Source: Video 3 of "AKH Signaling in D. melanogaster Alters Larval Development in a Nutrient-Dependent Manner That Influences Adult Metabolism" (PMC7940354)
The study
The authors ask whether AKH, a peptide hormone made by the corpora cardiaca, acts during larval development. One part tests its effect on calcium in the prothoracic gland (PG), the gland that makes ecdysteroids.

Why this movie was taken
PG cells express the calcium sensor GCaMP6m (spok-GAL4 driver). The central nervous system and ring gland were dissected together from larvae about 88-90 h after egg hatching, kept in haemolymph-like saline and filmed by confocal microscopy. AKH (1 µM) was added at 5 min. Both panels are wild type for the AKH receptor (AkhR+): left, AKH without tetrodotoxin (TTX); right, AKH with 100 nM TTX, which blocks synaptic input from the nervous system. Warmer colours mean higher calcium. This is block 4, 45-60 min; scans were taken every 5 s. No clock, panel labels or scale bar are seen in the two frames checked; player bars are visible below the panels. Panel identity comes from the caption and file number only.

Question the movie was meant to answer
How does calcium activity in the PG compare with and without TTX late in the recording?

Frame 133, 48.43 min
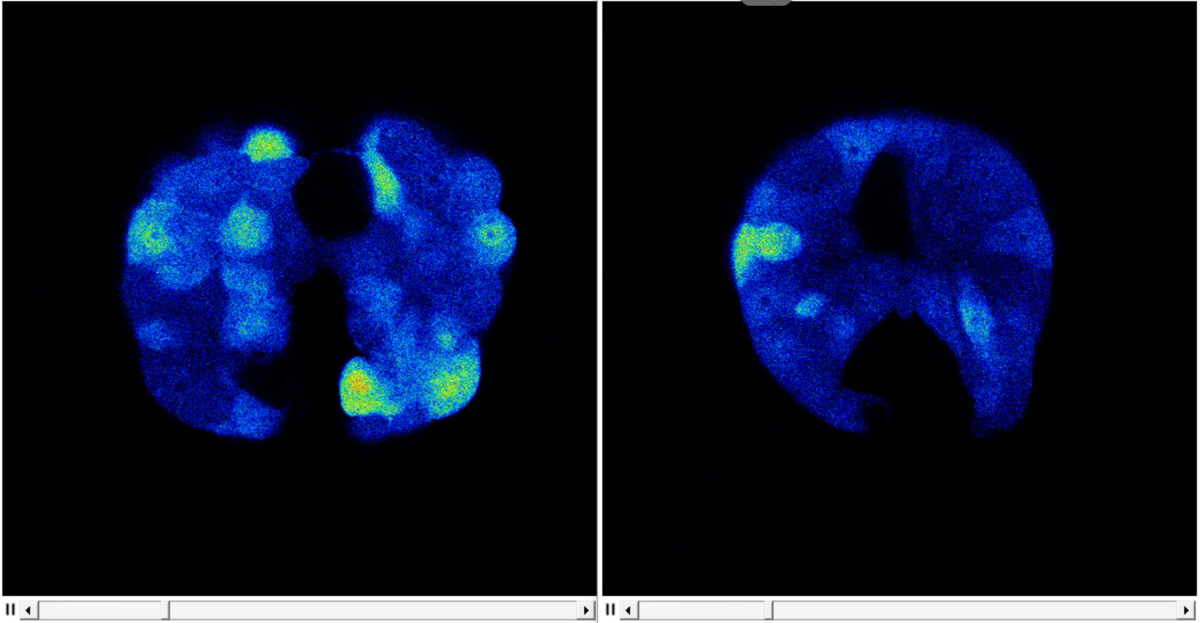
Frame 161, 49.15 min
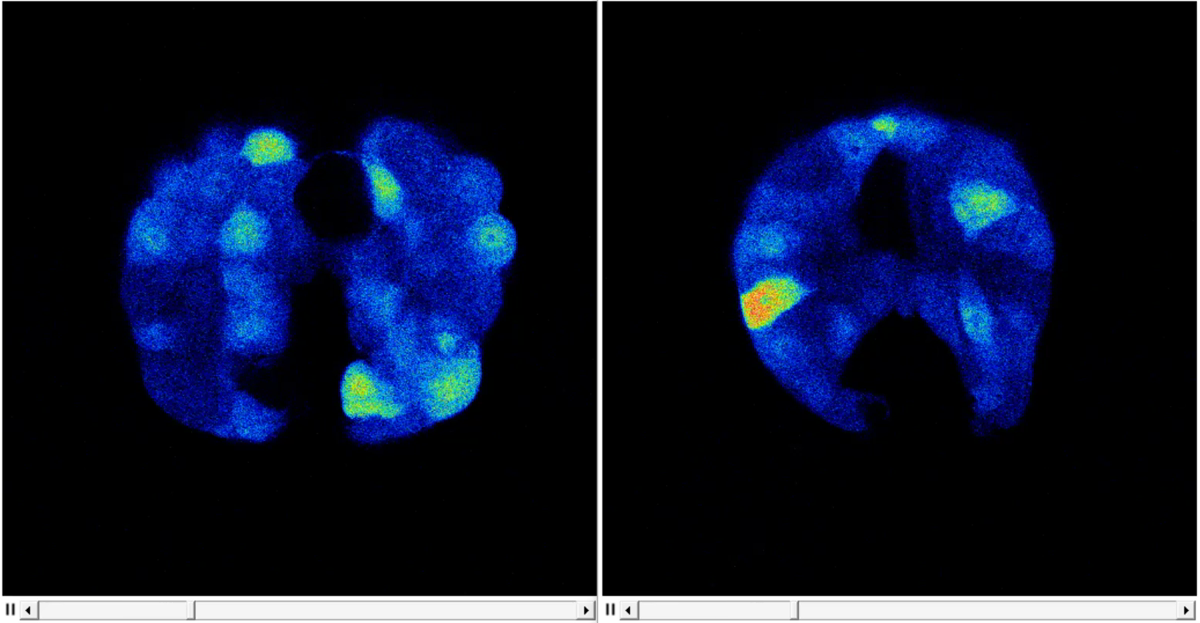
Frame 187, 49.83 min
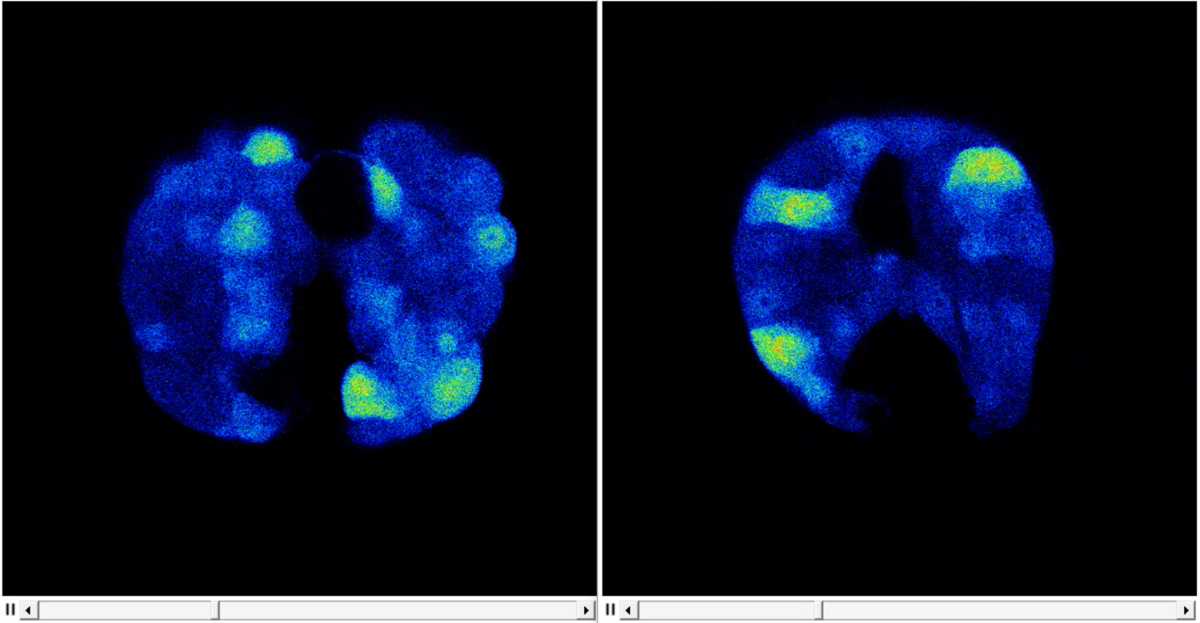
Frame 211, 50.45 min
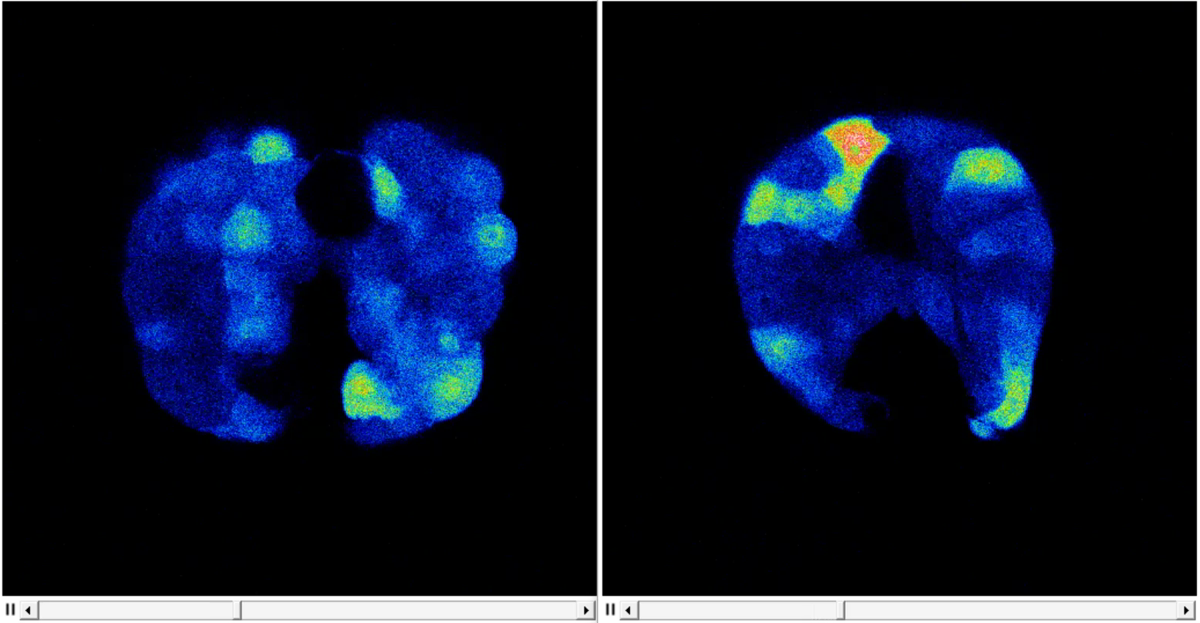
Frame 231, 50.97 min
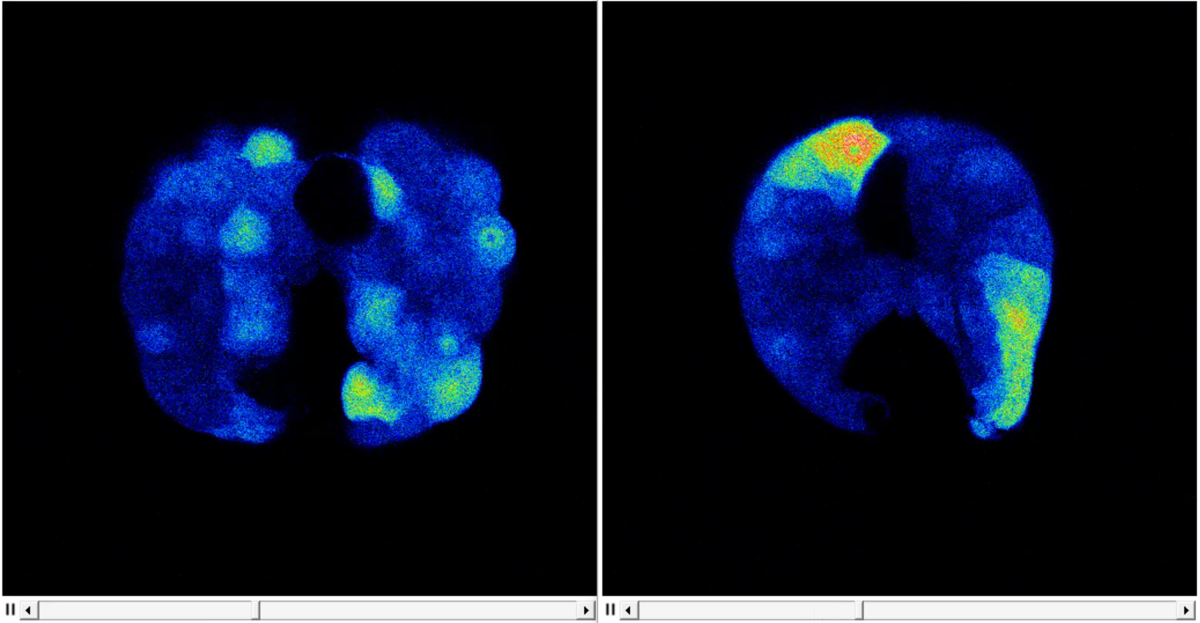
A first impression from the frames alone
Much of the TTX gland appears to replay one multi-cell sequence after about 6-8 min. The notes treat relays and oscillators separately, but two rounds use largely the same cells in roughly the same order. Round one: small inner cell 48.4, ringed lateral cell and midline patch 48.8, opposite-lobe inner cell 49.2, upper pair 49.7-50.1, gap cell 50.1, tip to strip and upper ringed cell 50.5-51. Round two: opposite-lobe inner cell 55.0, small inner cell 55.6, ringed lateral cell and midline patch 56.1, tip to strip 56.6-57.0, upper pair 57.0, gap cell 57.9, upper ringed cell 58.1-59.1. Not everything fits: the opposite-lobe cell moves earlier, and the lower lateral cell runs at about 4.5 min. If real, the gland holds a repeatable firing order without sodium spikes, which could come from coupling, similar refractory times or a slow shared signal. With only two rounds, similar single-cell periods could imitate a sequence.

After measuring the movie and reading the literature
Gland neighbours fire together, without one shared sequence
In one hormone-treated fly steroid gland with nerve spikes blocked, many cells light up again after about 6-8 minutes, but their order across the gland is no more alike than separate cell rhythms would give; what stands out is that close neighbours fire within half a minute of each other, usually in the same direction.

The test that matters most, the same order in earlier blocks or in other TTX glands, cannot be run: one such gland and one block are published. The tests that can be run go against the replay.

The larval prothoracic gland makes the moulting steroid. Here one gland, given AKH with tetrodotoxin, flickers cell by cell for 15 minutes. The first reader proposed that a sequence of about ten cells plays twice.

The events are real. After removing repeated playback frames and a loop frame and recovering intensity from the colours, all 10 named cells show a transient in both rounds, one of them weak the second time. But three of the ten also fire at other times, and bright cells outside the list join only one round.

The order is not special. Rank agreement is 0.66, the same as when the measured 6-8 min intervals are dealt out at random among cells (p 0.51); merging touching cells gives 0.74 against 0.76. At most 6 of 13 cells recur at one shared delay, within the range for independently shifted trains, while a synthetic replay scores 13 of 13. Automatically chosen regions agree, and 0 of 2 other movies shows a replay. Two rounds cannot exclude a loose replay.

What does exceed chance is local. Over all 32 pairs of close cells, onsets fall within 0.6 min of each other 32 times against 17 expected (0 of 2000 shuffles as high); 224 distant pairs show 134 against 135. Among 14 close pairs that co-fired at least twice, 11 kept the same direction and 3 did not. Handover can fail: the tip is followed by its strip in 2 of 6 events. Blur or split cells may add to the excess, though lags of 0.2-0.8 min are not blur.

I first explained the failures by slow recovery of the receiving cells. Tested over all close pairs, recovery was no longer before successes than before failures (p 0.82), so that is withdrawn. Cause and mechanism are untested. The gland is also bunched into busier periods (p 0.008), and distant pairs are slightly raised at 1 min, so some shared slow drive may contribute. Intervals differ between lobes, with exceptions.

The paper reports spike totals, higher with TTX, and no timing. The nearest known result is AKH-driven local waves from several pacemakers in fat body; wing disc and cochlea offer further cases. What remains is a modest new case in one gland. More TTX glands, earlier blocks and innexin knockdown would decide it.

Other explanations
Gland-wide stored firing order (about 6%). For: 10 of 10 named cells recur; rho is positive. Against: interval-shuffle, merged-unit, common-lag, template and automatic-ROI tests all null while the positive control is detected. A loose replay cannot be excluded with two rounds.

Lobe- or patch-wise repeat times (about 25% as an addition). For: opposite-lobe N, M, O, R, Q, S 5.68-6.43 min; D, C, G, G2 7.06-7.74; pixel medians 6.12 and 7.06. Against: relayed cells are not independent, the inner strip on the opposite side takes 8.02, one gland, groups chosen after seeing the data.

Slow shared rise in excitability (about 35% as a contributor). For: bunching p 0.008, far pairs p 0.01 at 1.0 min. Against: far pairs null at 0.3 and 0.6 min; only two bouts; local handover also bunches activity.

Optical spread or split cells making near pairs look coupled (about 20% as a partial cause). For: ROIs are close and single-plane. Against: many pairs have clear lags of 0.2-0.8 min, which blur cannot give.

Playback or display artefact (under 5%): duplicates and loop removed.

Remaining neural or peptide drive under TTX: not testable here.

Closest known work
Nearest opened: PMC11696257. AKH triggers calcium waves in Drosophila fat body; ex vivo, local waves start from multiple independent pacemakers and need Inx2/Inx3. Same hormone and local pattern; different tissue, no TTX, no order test in the passages read. Left as new: only that close cells of one AKH+TTX prothoracic gland co-fire above chance.

PMC5317010 (opened): wing-disc spikes, waves and oscillations explained by gap-junction relay and refractoriness. Different tissue; my refractory test in the gland was negative.

PMC6312409 (opened): cochlear slow waves about every 10 min, often from the same site, needing connexins. Mouse.

PMC7940354 (opened): source; spike totals only.

PMC8103234 (opened): ecdysone peptide review; the passages found give no calcium relay.

PMC8601605 (abstract only): wing-disc model with two cell populations joined by gap junctions.

Yamanaka et al. 2015, cited by the source for gland spikes, was not found in the open set; whether it shows relays is unchecked and could remove the novelty.

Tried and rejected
- Gland-wide replay: not needed (control detected).
- Refractory-gated relay, my first explanation: tested over all near pairs and not supported, p 0.82. The hand-picked pairs of a check looked supportive only because they were picked.
- Hand-picked pair locking, p about 0.02-0.11 for nine of ten pairs and 0.48 for N to R: replaced by the all-pairs test.
- Left-lobe rho 0.99 and right-lobe 0.79: interval-shuffle p 0.12 and 0.48, not claimed.
- Pixel rank correlation, left 0.40, right 0.86: pixels in a cell are not independent.
- Lobe interval difference p 0.0095: descriptive only.
- Return to the 45.00 pattern at 60.00: playback loop.

